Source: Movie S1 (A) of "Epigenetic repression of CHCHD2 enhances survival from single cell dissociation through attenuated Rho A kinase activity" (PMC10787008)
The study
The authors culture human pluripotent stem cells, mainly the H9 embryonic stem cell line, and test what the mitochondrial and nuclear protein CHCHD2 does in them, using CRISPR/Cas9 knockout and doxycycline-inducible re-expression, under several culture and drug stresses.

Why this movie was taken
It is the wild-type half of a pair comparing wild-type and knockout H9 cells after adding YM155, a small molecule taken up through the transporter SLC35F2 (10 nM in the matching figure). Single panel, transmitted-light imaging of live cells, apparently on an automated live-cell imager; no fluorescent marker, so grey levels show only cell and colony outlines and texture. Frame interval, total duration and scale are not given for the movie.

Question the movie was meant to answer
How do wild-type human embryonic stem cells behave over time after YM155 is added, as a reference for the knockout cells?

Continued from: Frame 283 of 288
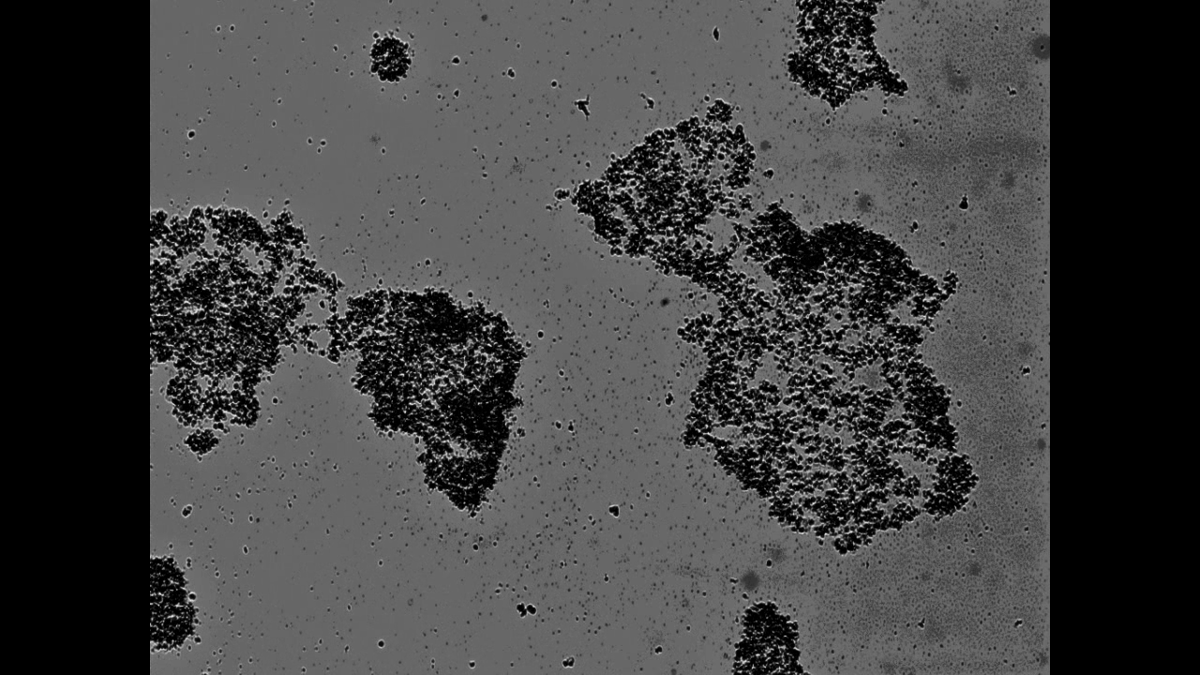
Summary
Wild-type H9 cells survive as adherent sheets, with E-cadherin junctions linking neighbours, integrins gripping the dish and actomyosin tensioning both. YM155, imported through SLC35F2, damages DNA and lowers survivin in other work; in pluripotent cells p53 accumulation and death precede the large fall in survivin (PMC6532689). The file holds 48 captured images, each repeated for six frames, and the real interval is unknown, so times are frame numbers.

At frame 1 the colonies are flat and cohesive. They spread until about frame 55, when the area they cover is roughly 14% above the start, and two neighbours broaden their bridge, while rounded, probably dying cells gather behind the margins. Area falls from about frame 61, and by frame 67 small colonies are breaking into clumps. At that point rounded cells cover about 14% of a band just inside the large colonies' margins but about 2% of their centres. Around frame 103 they form nearly continuous belts, holes open and the bridge starts to fail. Rounding reaches the cores by frame 127, and almost no flat sheet remains by frame 163. Contraction of still-linked cells probably adds to the tearing. From frame 198 to 283 motion dies away, apart from one late cell that rounds at about frame 223 and a few local shifts, and no sheet regrows.

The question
After YM155 addition, wild-type cells first spread and stay joined, then round up progressively from colony margins inward, retract and collapse without visible recovery. The movie answers this descriptive question clearly: compare frames 1, 55, 103, 127, 163 and 283.

It answers the wider question only partly. No viability or caspase marker proves apoptosis, and onset cannot be given in hours. The wild-type identity rests on file order. In the study's untreated wild-type movie, colonies grow and fuse while carrying scattered rounded bodies and no thick death belt, which favours a drug effect, although that culture starts sparser and is not matched. In the knockout movie small colonies also condense early, but one colony at the field's edge keeps advancing its margin almost to the end, long after every wild-type sheet has failed. CHCHD2's presence therefore does not prevent collapse, and in these single fields the knockout looks more resistant, not less. Why is not shown: differences in drug uptake, DNA damage or the apoptotic threshold would all fit.

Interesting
1. Rounding starts in peripheral bands and small colonies, and cores fail later (frames 49 to 127). Edge cells may take up more YM155, cycle faster or lack protective contacts; in other work, edge cells of human embryonic stem cell colonies also show higher myosin activity and traction (PMC4585749). The pattern is clear, the cause uncertain. Test: map SLC35F2, cell-cycle state, γH2AX and cleaved caspase-3 against distance from the edge, with micropatterned colonies of different sizes.

2. Cores pull away from their own rims and pile into dense knots (frames 103 to 163), so contraction may spread damage by breaking neighbours' contacts. I am moderately confident in the contraction, much less that it kills cells. Test: add a ROCK or myosin inhibitor, or separately a caspase inhibitor, then track tearing and caspase activation with a live reporter.

3. A cell beyond the large colony's upper-left lobe lies flat on the dish from about frame 139 to 217, while the sheets around it are collapsed, then rounds within one imaging step and never respreads. It may reflect variable drug sensitivity or partial differentiation, but one cell is weak evidence. Test: live viability and OCT4 reporters, followed by washout and regrowth.

